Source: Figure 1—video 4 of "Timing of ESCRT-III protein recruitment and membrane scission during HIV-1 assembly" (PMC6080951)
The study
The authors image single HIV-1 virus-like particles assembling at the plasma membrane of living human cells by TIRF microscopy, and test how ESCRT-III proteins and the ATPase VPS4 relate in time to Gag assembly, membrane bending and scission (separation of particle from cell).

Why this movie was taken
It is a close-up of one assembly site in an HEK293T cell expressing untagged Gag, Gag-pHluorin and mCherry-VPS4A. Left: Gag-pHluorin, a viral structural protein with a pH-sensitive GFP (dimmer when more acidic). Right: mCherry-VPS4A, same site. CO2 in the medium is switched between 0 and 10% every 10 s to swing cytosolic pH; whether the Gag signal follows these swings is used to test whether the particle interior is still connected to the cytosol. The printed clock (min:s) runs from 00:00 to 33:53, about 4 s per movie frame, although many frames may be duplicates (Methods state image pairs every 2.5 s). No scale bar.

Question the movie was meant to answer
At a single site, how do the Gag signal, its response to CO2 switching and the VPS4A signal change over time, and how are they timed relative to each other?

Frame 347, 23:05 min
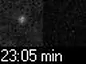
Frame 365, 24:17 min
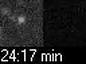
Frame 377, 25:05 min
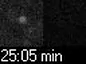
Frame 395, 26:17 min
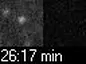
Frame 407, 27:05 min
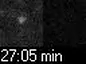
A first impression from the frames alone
The sealed particle stays nearly insensitive to CO2, although CO2 itself can cross membranes. Seen: after about 21:25-21:53 the focus loses most of its 20 s swing while the surrounding Gag haze keeps swinging. The notes explain this only by protons no longer passing the neck. Established: CO2 generally crosses lipid membranes and forms acid on hydration, slowly without carbonic anhydrase. A closed neck alone therefore need not make the lumen blind to CO2. Inference: the steadiness may also mean that the particle has little carbonic anhydrase, strong buffering by packed Gag, or slow CO2 entry. The small residual swing, about a fifth of the original until about 26:00, could then be slow CO2 hydration inside a fully sealed particle rather than a leaking neck. The steady, rather dim level could reflect adjustment to time-averaged CO2, not only acid trapped at the moment of closure.

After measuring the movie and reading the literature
Sealed HIV-like particle barely follows CO2 changes
After one budding HIV-like particle closed, its pH-sensitive glow nearly stopped following the CO2 switching; the authors already explain this by saying that CO2 may still enter but the enzyme that turns it into acid is missing, and the cause of the small leftover swing stays untested.

What was not tested comes first: nothing here measures carbonic anhydrase, buffering or CO2 entry, and no particle was followed under both step lengths. The mechanism is therefore inferred.

A budding HIV-like particle shares its interior with the cell until its neck is cut. The cell's pH is swung with CO2 every 10 s. The reader saw that after closure the Gag-pHluorin glow hardly swings, and argued that a closed neck alone should not do this, since CO2 crosses membranes.

The observation holds for this one particle. The focus swings by 25% of its mean in step with the haze until VPS4A departs, then by 12%, 8% and finally 3-5%, while the haze stays at 23-24%. In absolute terms the residual is one fifth of the original until about 26:30, then one tenth and barely above noise. Frame repeats, saturation and spot broadening do not explain it. The residual lags the haze by about 2 s (-40±10 degrees), in every aperture tried. A fall in swing after VPS4A also appears in the one other measurable close-up.

The main explanation is the authors' own. They write that CO2 may still enter the sealed particle and that lost sensitivity indicates missing carbonic anhydrase, citing their 2008 work and virion proteomics. The reader's premise that protons at the neck are the only explanation is wrong for the paper.

What remains is the residual. The longer steps that the reader proposed were done at 120 s; Figure 2 calls the traces fixed, though waves remain. Slow hydration predicts a larger, delayed response. The results are mixed. For it, 35 of 102 puncta swing below 9% in the 20 s field but only 3 of 202 in the 120 s field. Against it, puncta chosen by age show old/new ratios of 0.41 at 20 s and 0.36 at 120 s in the middle third; only the late third rises, 0.47 against 0.71, with 8 old puncta. Just after closure the two close-ups agree, 0.30 and 0.28. Lags at 120 s steps are too small for one slow process. In the 20 s field, 31 weakly responding puncta are in phase, as nearby open Gag predicts. Different cells, unwitnessed closure and unknown display scaling weaken all field comparisons.

I keep closure plus little carbonic anhydrase at 0.65. The residual is probably a mixture, with nearby open Gag the leading part. Whether the dim final level is trapped acid or time-averaged CO2 cannot be told. The finding is mostly the paper's own.

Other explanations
Rivals overlap; probabilities are for each being the main cause of what it names.
1. Residual swing is from open Gag next to the sealed particle or imperfect haze subtraction (0.45). For: the residual in 31 weakly responding puncta of the 20 s field is in phase, +2 [-21,+8] deg. Against: lag of 32-40 deg at the main site, one particle.
2. Strong buffering by packed Gag, with or without carbonic anhydrase (0.25 as the main cause of the insensitivity). For: similar ratios at both step lengths in the age-chosen puncta and just after closure. Against: fewer nearly blind puncta in the 120 s field.
3. Neck closes gradually or leaks (0.15 for the residual). For: residual falls from 12% to 4% over about 5 min. Against: a neck open to protons should equilibrate far faster (inference).
4. Membrane or Gag shell keeps CO2 out (0.1). Against: swing persists with 120 s steps at the close-up after VPS4A, if that particle is sealed.
5. Focus or display artefact (0.05). Spot width is steady in the main movie; the 120 s close-up shows width spikes at several switches, but its plateaus still differ by 1.19±0.02. Display scaling is unknown.
6. Dim final level set by time-averaged CO2: cannot be decided; bleaching, axial shift and scaling are uncontrolled. The authors report low, high and intermediate fixed states with 120 s steps, which favours some trapping.

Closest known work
PMC6080951 (source, opened in part): the nearest. Same phenomenon, same main explanation. Left as new: only numbers for the residual swing and its 2 s lag in one particle.
Jouvenet et al. 2008 (not opened; known through the source): budded VLPs less sensitive to CO2, carbonic anhydrase exclusion suggested.
PMC3386619 (passage opened): review; Jouvenet used CO2 and Gag-pHluorin to show virions disconnected from the cytosol within about 30 min. No carbonic anhydrase in that passage.
PMC3739801 (passages opened): low external pH quenches Gag-iGFP only marginally unless the viral membrane is permeabilised. Same idea of a proton-tight particle; no CO2 test.
PMC12871926 (abstract opening only): carbonic anhydrases enhance CO2 diffusion into oocytes; general physiology.

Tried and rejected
Aperture minus annulus replaced by PSF fit; one script failed on syntax. Haze leakage tested with 8 aperture/background choices; the lag persisted in the one particle. A single slow first-order filter rejected because lag at 240 s is too small. Dips to about 20 in the 120 s close-up rejected as blur: much reduced with free-width fits and coinciding with width spikes. Fig 1 video 2 decay rejected: the spot leaves the fixed window.
My earlier class comparison (2.1 against 18.5% at 20 s; 19.6 against 32.3% at 120 s) is withdrawn as evidence of growth: the weak class was cut at 7% in one movie and 20% in the other, which partly forces the difference. Its rise from about 14% to 19.6% between thirds may be regression to the mean. A second punctum in the 120 s close-up swings 10% with a 10 s lag, but was never seen to close.

